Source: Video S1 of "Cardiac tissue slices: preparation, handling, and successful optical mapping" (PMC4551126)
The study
The authors cut 350-400 µm slices of rabbit and guinea pig left ventricle, load them with fluorescent dyes, pace them electrically, and map transmembrane potential (Vm) and calcium with a 128 × 128 pixel camera.

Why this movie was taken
It is an example of their semiautomated data processing, using Vm data from one representative rabbit slice. Vm comes from a voltage-sensitive dye; contraction is blocked with blebbistatin. Processing includes detecting each upstroke, fitting polynomials to the raw points and correcting baseline drift; pixels with very weak signal are classed as no signal. Top: surface plots of raw (left) and cleaned (right) Vm; the horizontal axes appear to be camera pixels, and height and colour appear to show Vm. Bottom: two plots of raw and cleaned traces, apparently black and red, probably from two places in the slice (not stated). The blue vertical line appears to mark the current time, on an axis in ms. Pacing site and rate are not stated.

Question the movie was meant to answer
How do the raw and processed Vm signals compare, across the slice and over time?

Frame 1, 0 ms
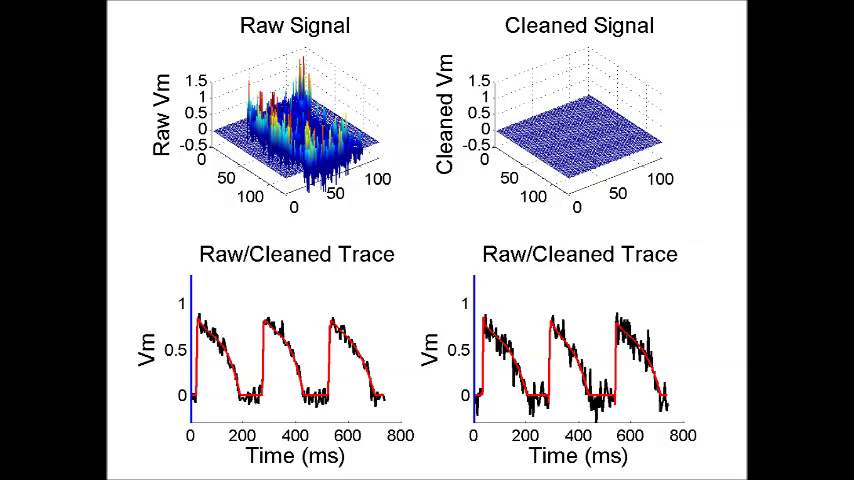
The sample is a thin sheet of living rabbit left ventricle, whose myocytes are coupled by gap junctions, so that excitation started by a pacing pulse spreads from cell to cell. In ventricular myocytes generally, sodium channels drive the fast upstroke, L-type calcium current sustains the plateau, and potassium currents repolarise the membrane. The voltage dye reports this sequence as relative Vm, and blebbistatin uncouples it from contraction, so movement should contribute little.

The full traces already show three action potentials about 250 ms apart, each with an abrupt upstroke, a sloping plateau and repolarisation over roughly 150-175 ms, the middle one shortest at both sites. The second site fires 10-12 ms after the first on every beat, as expected if a wave reaches it later. The movie will test whether cleaning preserves this timing and shape across the slice.

At 0 ms the myocytes are at rest, before the first upstroke: both traces sit near zero and the cleaned surface is flat. The tall raw spikes are therefore probably not depolarised cells. They are scattered pixel by pixel and tallest toward the slice margins, which suggests noise magnified where the dye signal is weak, perhaps over thin or cut-damaged tissue.

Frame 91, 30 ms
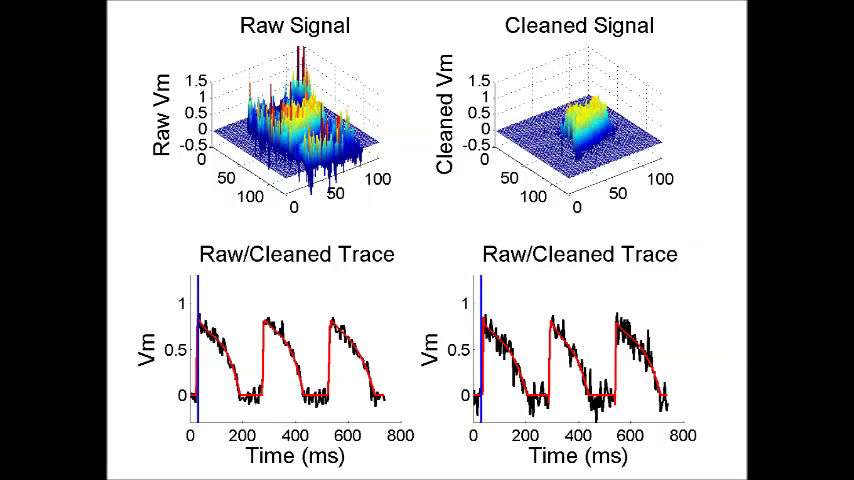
A wave of depolarisation has started in the middle of the slice and is spreading outward. The cleaned surface shows a small focus rising near 12 ms and reaching plateau level by about 18 ms. By 28-30 ms the excited patch has stretched into a ridge across the slice's short axis. Myocytes at the steep rim are probably firing their sodium-driven upstrokes as gap-junction current from excited neighbours brings them to threshold. Cells behind the rim stay depolarised because each action potential far outlasts the time the front takes to pass. The single origin fits a pacing electrode there, although its position is not given, and the elongated spread suggests faster conduction across the short axis.

The first trace site fired near 23 ms and is now just past its peak, while the second is still at rest, so the front lies between them in activation time.

The raw map shows the same rise in the same region, so cleaning has not invented the wave. The isolated marginal spikes flicker without joining it, supporting noise. The slight cleaned dips near the origin at about 10 ms may be fitting undershoot before the upstroke.

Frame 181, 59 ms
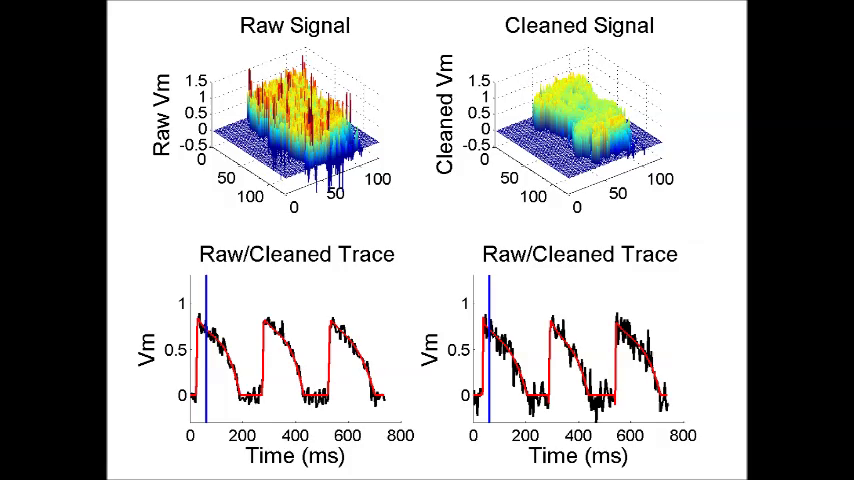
The wave has now excited nearly all the myocytes that the cleaned map keeps, about 45 ms after the focus appeared, but one corner at the end opposite the broad end is still at rest. The depolarised ridge spans the slice's short axis by about 36 ms and then advances toward both ends. It fills the broad end at roughly 48-57 ms and moves more slowly the other way, although the origin lies near the middle. No retained region has been passed over, so gap-junction coupling is probably good enough here to carry the wave without block, despite the cut surfaces. Absolute speed cannot be given without the pixel size.

The second site fired near 33 ms as the front passed it. Both sites are now in the early plateau, where inward calcium current probably nearly balances outward potassium current, so Vm sags only slowly (roughly 0.7).

The raw map fills in along the same path, so the fitting has kept the order of activation. Its footprint is broader: some margin pixels still swing below zero without joining the plateau, and the cleaned map omits them and leaves a notched waist. That notch probably marks weak-signal pixels rather than unexcited tissue.

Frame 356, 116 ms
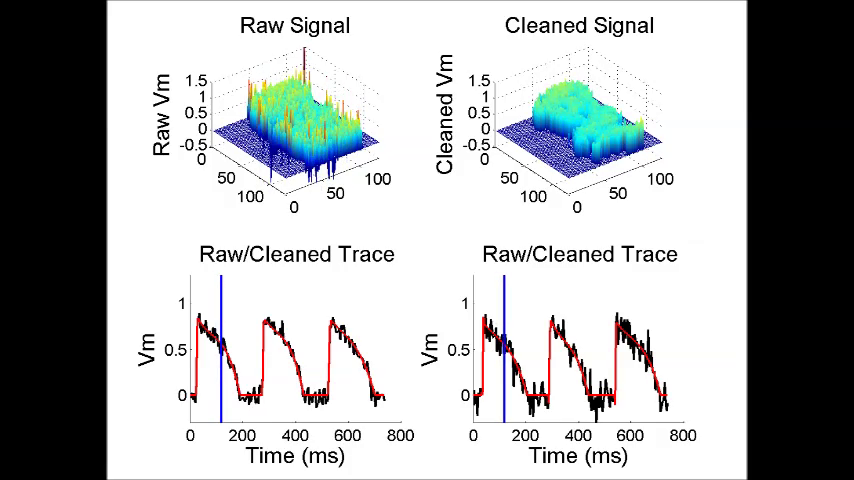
The last myocytes to fire join by about 69-78 ms, in a corner at the far end, so excitation took about 60 ms to cross the slice. The whole sheet is now moving through the plateau, with Vm sagging gradually from about 0.7 to 0.55 at both sites and the whole cleaned surface sinking with it. L-type calcium current is probably inactivating while delayed-rectifier potassium current grows, so net outward current slowly wins. The steeper final repolarisation lies just ahead.

At 116 ms part of the late corner's edge still stands higher than the middle of the slice, as expected if those cells are earlier in their action potential, though weak-signal scaling at the margin could contribute.

The raw map shows both the late corner and the decline, so cleaning has preserved them. Its spikes are tall on every other camera frame, about 2 ms apart, and weaker on the frames between. That is far too fast for plateau currents, and it supports noise.

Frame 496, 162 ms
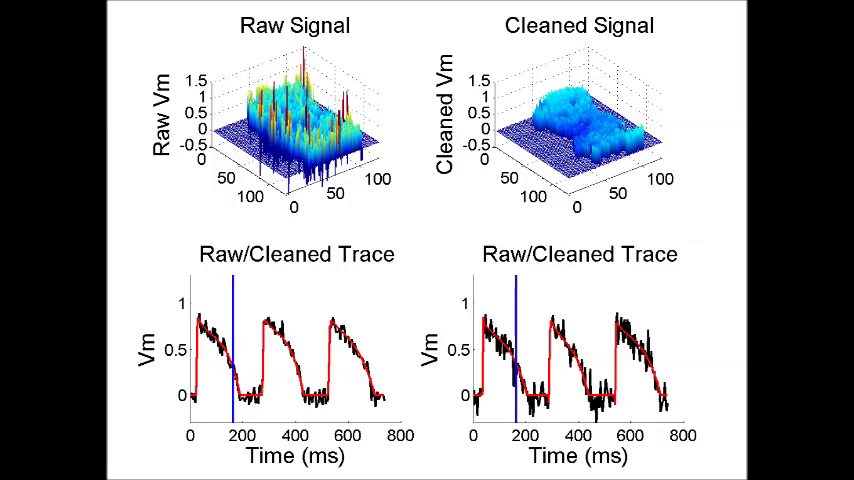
The myocytes are moving from plateau into faster repolarisation: Vm falls from about 0.55 to 0.30 at the first site and 0.35 at the later-firing second site, roughly twice as steeply per millisecond as during the earlier sag. Delayed-rectifier potassium current has probably overtaken the waning calcium current. In ventricular myocytes generally, inward-rectifier potassium current then grows as Vm falls, speeding the final return to rest.

Repolarisation is uneven. By 162 ms the middle of the slice is clearly lowest, while much of the broad end and the late corner at the other end remain higher. The wave began in the middle and reached both ends later, so activation order can explain the pattern. Regional differences in action potential duration could still add to it.

The raw map also sinks first in the middle, so fitting did not create this gradient. The second site's brief raw dip well below its fit is probably noise, which the polynomial smooths over.

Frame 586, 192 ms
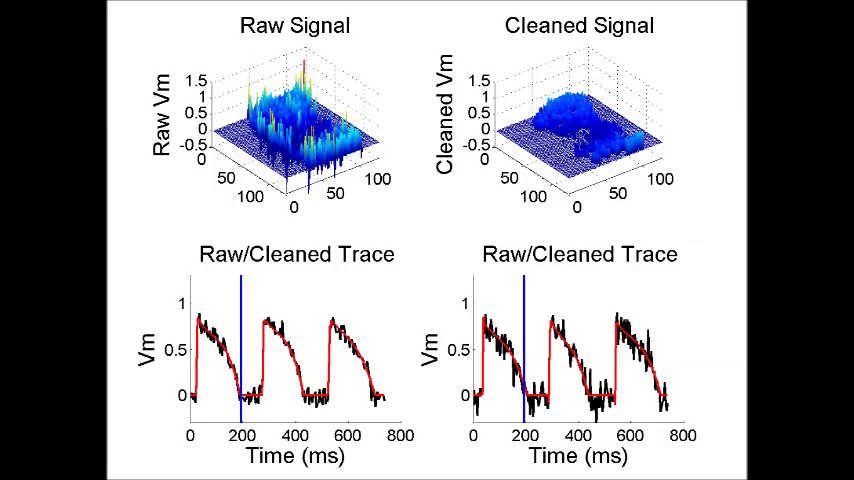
The first myocytes are completing repolarisation. The first site falls from about 0.30 to rest by roughly 190 ms, about twice as steeply as before, while the second is still slightly depolarised (roughly 0.1). Inward-rectifier potassium current has probably joined the delayed rectifiers to pull Vm down.

The second site's lag resembles its later upstroke, so similar action potential durations, near 165 ms, can explain recovery order at these two sites.

Across the slice, the middle reaches rest first, leaving depolarised tissue at both ends. The broad end holds the larger area, but Vm is highest at the edge of the late corner, the last tissue to fire. Recovered middle cells are probably regaining sodium-channel availability before the ends do. Activation order fits this sequence, although durations may also differ.

The raw map shows the same central valley, so cleaning has kept the recovery pattern. However, the cleaned trace turns abruptly into a flat zero baseline while raw Vm fluctuates around it, so the fit probably influences the exact end of repolarisation.

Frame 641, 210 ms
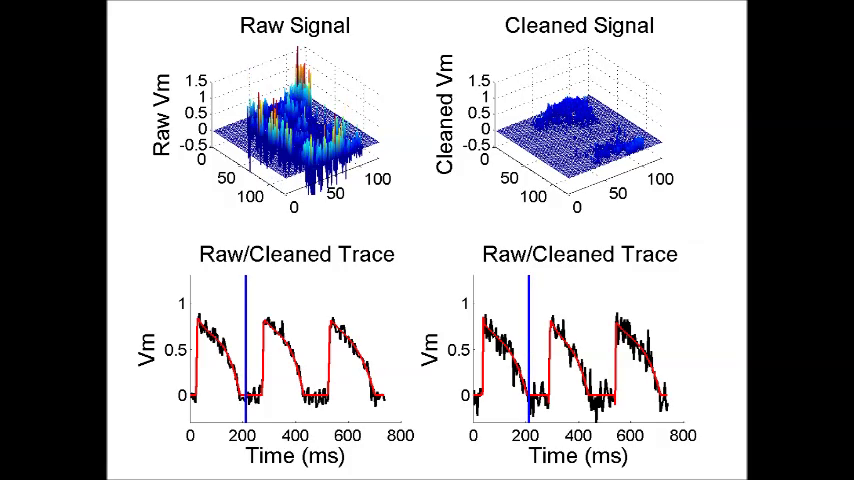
The last myocytes are repolarising while most of the slice is already at rest. The second site reaches baseline at about 200-205 ms, so both trace sites are now in diastole. Inward-rectifier potassium current probably holds Vm there until the next upstroke, roughly 65-75 ms away.

In the cleaned map, the quiet middle widens until only two shrinking patches stay depolarised: a wide, low dome at the broad end and a narrower remnant at the late corner, whose edge is the more depolarised of the two. The corner's delay fits its activation near 69-78 ms. The broad end's delay fits too. Its cells fired at about 48-57 ms, so action potentials near 165 ms would bring them to rest at roughly 213-222 ms. Timing therefore explains most of this pattern, without ruling out smaller regional differences in duration.

The raw map shows the broad-end dome sinking too, supporting real late recovery. Its margins still carry large positive and negative spikes beside cells at rest, which again points to noise rather than persistent excitation.

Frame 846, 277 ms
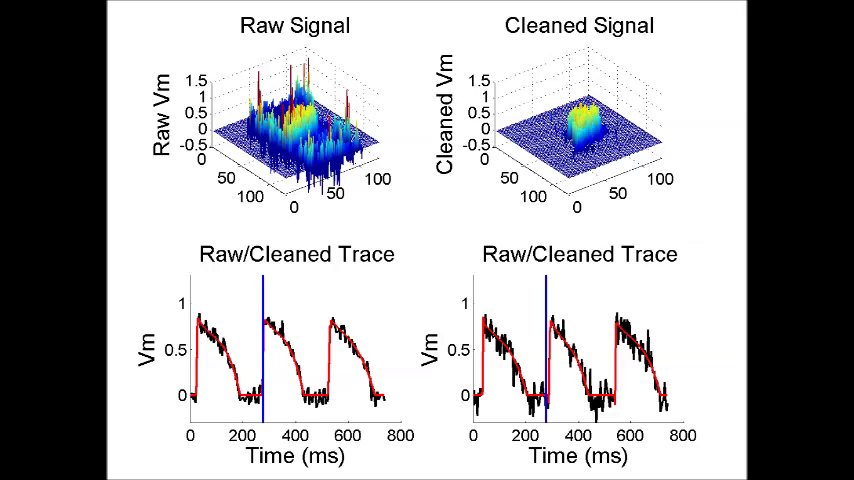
The slice has completed diastole and started a second beat. The last depolarised myocytes reach rest by about 232-240 ms, the broad end at nearly the same time as the late corner, and all retained tissue stays quiet to about 255 ms. Sodium channels have probably recovered enough by then to support a new upstroke.

A small focus then rises in the middle of the slice by 266 ms and is a steep-sided, plateau-level patch by 277 ms. It follows the first focus by about 252 ms and rises in the same place, as expected with regular pacing from a fixed site. The first site is firing while the second still rests, so activation order repeats.

This central origin again predicts middle-first recovery from activation order, although differences in duration remain possible.

The raw map also raises a central dome, so the new wave is real. Its marginal spikes persisted through diastole, strengthening the noise reading.

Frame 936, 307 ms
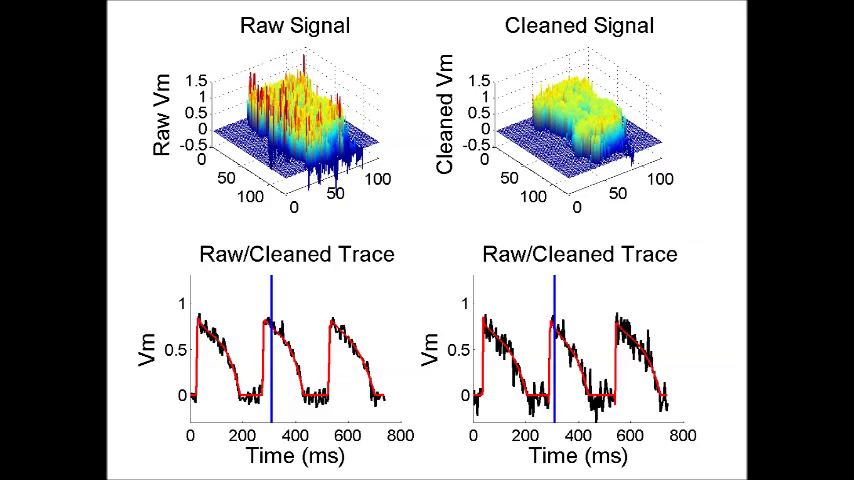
The second wave has spread from the middle toward both ends, exciting most of the slice by 307 ms. By 282 ms the central patch has become a ridge across the slice's short axis, and only then does it broaden lengthwise. The front covers ground roughly twice as fast across the short axis as toward the ends. Ventricular myocytes generally conduct faster along their long axis, where gap junctions are concentrated, so the fibres probably run in the ridge's direction. The second site fires near 286 ms, again 10-12 ms after the first, and both enter early plateau.

The broad end fires mostly at 302-307 ms, close to its timing in the first beat, so its late start recurs. The late corner remains at rest, as at this stage of beat one.

The raw map activates in the same order, and the cleaned notch returns in the same place, consistent with fixed weak-signal pixels rather than conduction block.

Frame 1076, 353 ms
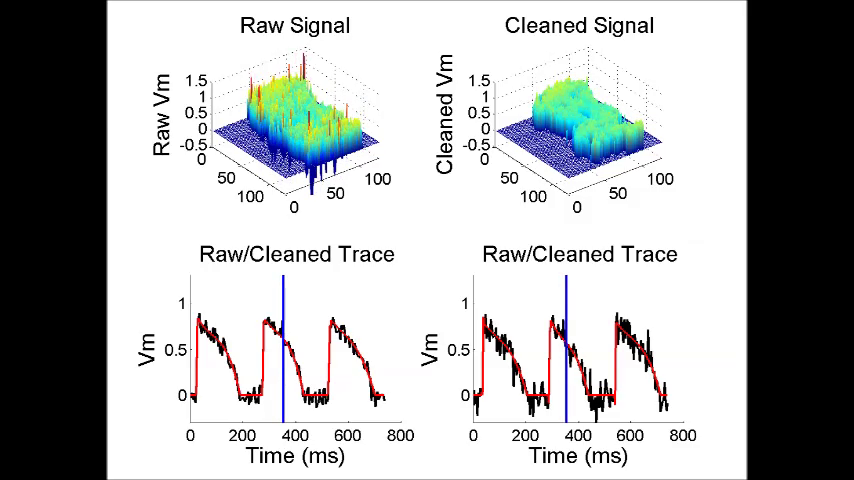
The late corner completes the second activation, and the whole slice then settles into plateau. Cells there are still partly at rest at 314 ms but depolarised by about 322 ms, much as in beat one, so the slow arrival is a reproducible part of this wave's path.

Behind the front, Vm sags from about 0.75 to 0.6 at both sites, probably as L-type calcium current inactivates and delayed-rectifier current grows. The middle sinks first, leaving both ends higher by 353 ms, as expected if the earliest cells to fire lead recovery.

The raw map declines in the same pattern. It also rises over the area cleaned away at the notch, supporting excited tissue with weak signal there. The full fitted traces suggest that beat two lasts about 150-160 ms, slightly less than the beats either side. That could be mild alternans, but three beats and uncertain fitted endpoints cannot establish it.

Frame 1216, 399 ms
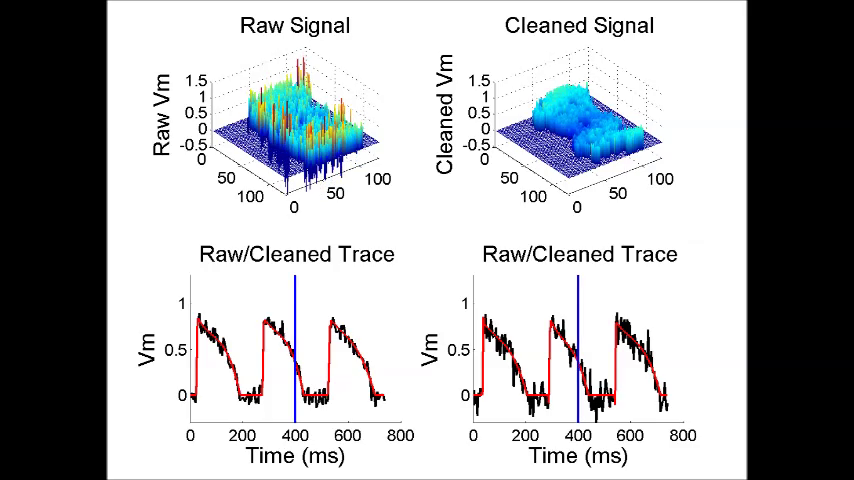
The myocytes are leaving the second plateau and speeding up repolarisation: Vm falls from about 0.6 to just under 0.4 at both sites, as delayed-rectifier potassium current probably overtakes the waning calcium current. Inward-rectifier current should add to this as Vm drops further.

The middle of the slice again leads. By 391-399 ms it forms a distinct valley between the higher broad end and late corner, so the recovery gradient repeats, as expected if activation order sets much of it.

The second site fired 10-15 ms later, yet its Vm now nearly matches the first site's. Its fitted plateau therefore falls somewhat faster, which could be a local difference in action potential shape or an effect of fitting noisier data.

The raw map develops the same central valley. Its marginal spikes swing strongly both ways without following this decline, as expected of noise.

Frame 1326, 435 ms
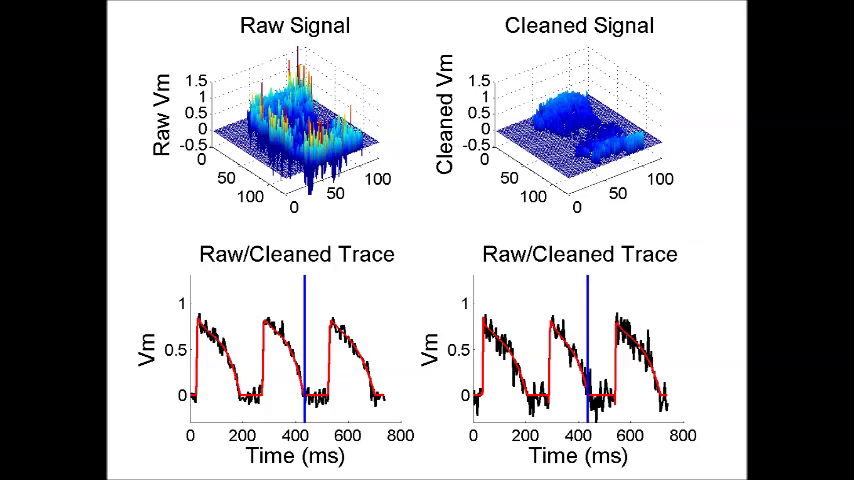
The myocytes are in the steepest part of repolarisation. The first site drops from just under 0.4 to rest by about 430 ms, about twice as steeply as before, and the second is almost there at 435 ms. Inward-rectifier current probably dominates now, because its conductance rises as Vm falls and so speeds its own descent.

The middle of the slice, excited first, reaches rest first. The valley there deepens to baseline by about 429-435 ms, separating a wide, sinking dome at the broad end from a narrower ridge at the late corner, which is the more depolarised of the two, as expected of the last tissue to fire. This repeats beat one, so the recovery order is a stable property of the preparation. Depolarised ends could pass current into the recovered middle, but no re-excitation appears there.

The second site now trails by only about 5-10 ms, less than at its upstroke, suggesting a slightly shorter action potential. Its raw trace scatters widely around the fitted endpoint, however, so that difference is uncertain. The raw map shows the same central valley, so cleaning has not created it.

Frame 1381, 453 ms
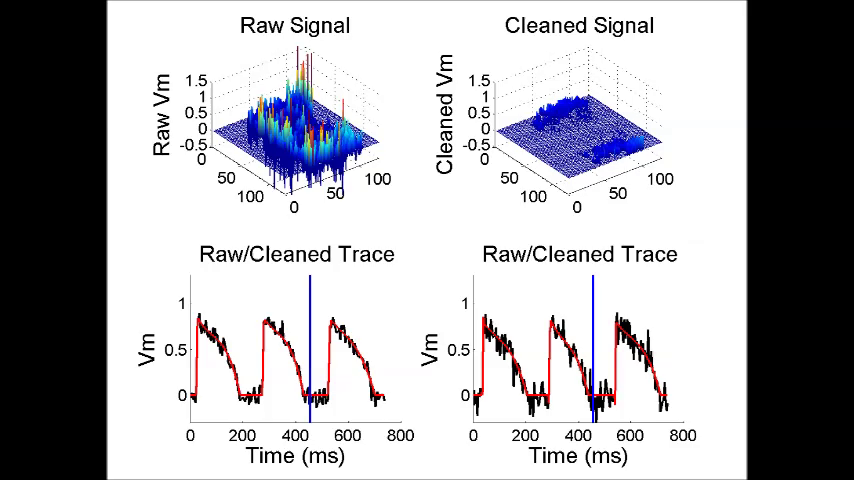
The myocytes are finishing the second repolarisation from the middle outward. Both trace sites are now at rest, the second having arrived at about 438-440 ms, so cells there are probably held near resting potential by inward-rectifier current while their sodium channels recover.

Only the two ends, excited last, are still repolarising. In the cleaned map, both sink and shrink steadily to thin, low remnants by 453 ms, with nothing spreading back into the recovered middle. The late corner's outer edge remains more depolarised than the broad end (roughly 0.2 against 0.1), which fits its later firing and needs no large difference in duration.

The raw map also subsides at the broad end, so this late recovery is real. The second site's raw trace averages slightly below zero where the fit is flat. Ventricular myocytes do not normally hyperpolarise after repolarisation, so this is probably noise or leftover baseline drift.

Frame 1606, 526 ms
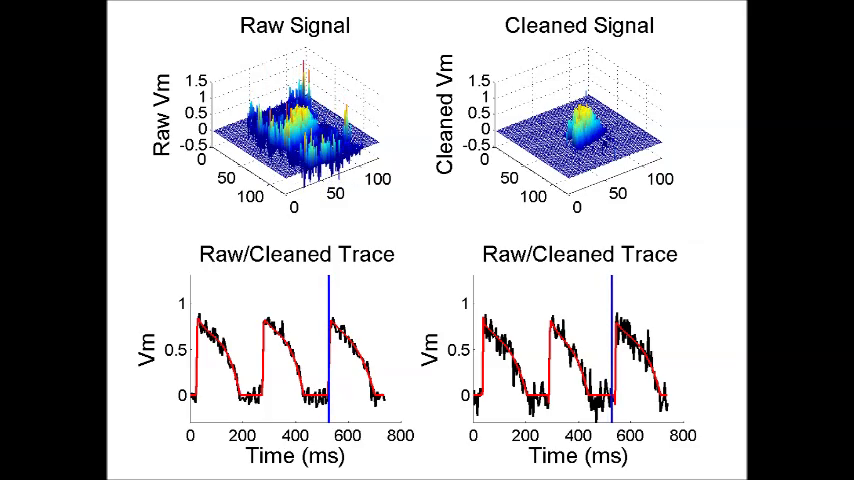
The slice has finished its second recovery, rested and begun a third beat. Both ends fade together until only trace remnants are left by about 478 ms, the late corner's last ones disappearing by about 489 ms, so the cells that fired last again recover last. Beat one reached the same stages about 243-247 ms earlier, whereas the upstrokes were about 252 ms apart. Recovery therefore came some 5-10 ms earlier in this cycle across the slice, which supports a slightly shorter second action potential rather than a change confined to the trace sites.

After a brief quiet interval, the myocytes in the middle fire: the retained map is flat at 502 ms, a small focus is rising there by 514-517 ms, and a steep-sided, plateau-level patch stands there by 526 ms. The first site is on its upstroke and the second still rests, so sodium channels at the origin have probably recovered enough to respond to another regularly timed pacing pulse.

Raw Vm raises the same dome, confirming the wave. Fitting undershoot adds small dips around the early focus, and the second site's fit also dips just before its third upstroke.

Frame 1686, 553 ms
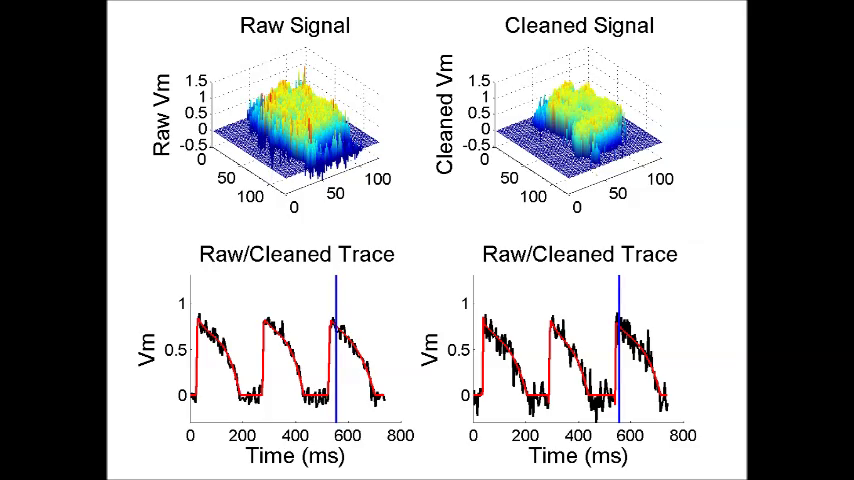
The third wave is taking the same route as the second, which suggests that sodium-channel availability and gap-junction coupling have recovered enough to support similar conduction, within a few milliseconds. The central patch lengthens across the slice's short axis by about 531 ms, then broadens toward both ends from 535 ms. The repeat of this elongated start supports faster conduction in that direction, probably along the fibres, though fibre orientation is not shown.

The second site fires near 537 ms, again 10-12 ms after the first. Cells at the broad end join mostly at 548-553 ms, about 250 ms after their second upstroke, while part of the late corner is still low. Both trace sites are now entering plateau, where L-type calcium current probably offsets much of the outward potassium current.

Raw Vm fills in along the same path, including across the notch, so cleaning preserves the activation order but omits some excited, weak-signal tissue. The largest marginal spikes, both upward and downward, come and go at 535-544 ms without following the front, as expected of noise.

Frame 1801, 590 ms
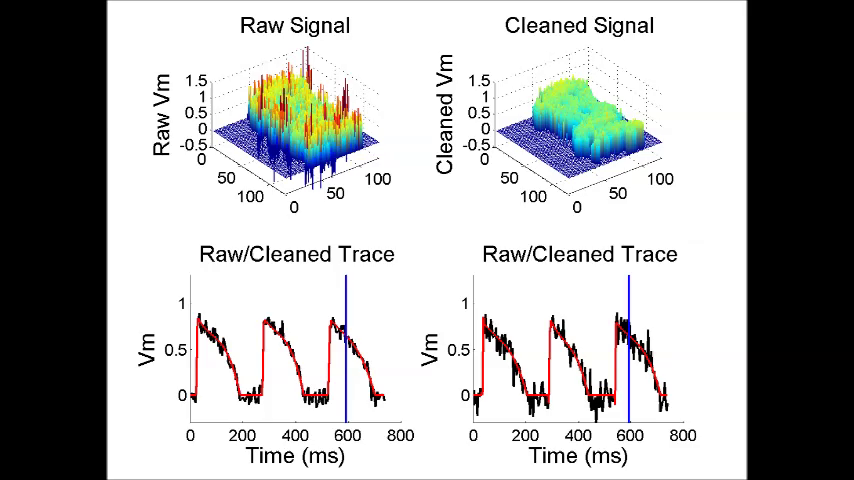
The late corner fires last again, and the slice then settles into its third plateau. Cells there are still partly at rest at 559-565 ms but mostly depolarised by about 571-575 ms, roughly 250 ms after their second activation. Slow arrival at this corner has now occurred on all three beats with no sign of block. The corner is no farther from the mid-slice origin than the remote parts of the broad end, which fire 15-20 ms sooner, so local coupling or fibre direction probably sets the delay rather than path length or incomplete recovery.

Behind the front, fitted Vm sags from about 0.75 to 0.65 at both sites as inward calcium current probably wanes against growing potassium current. The first-excited middle is already lower than both ends at 590 ms, so the recovery gradient is forming again.

The raw map fills the same corner and sinks in the same order. Its spikes, such as those at 559 and 590 ms, grow across many pixels together on every other camera frame and shrink on the frames between. That refines the pixel-by-pixel reading: part of the noise probably has a shared source in illumination or camera readout, magnified where signal is weak.

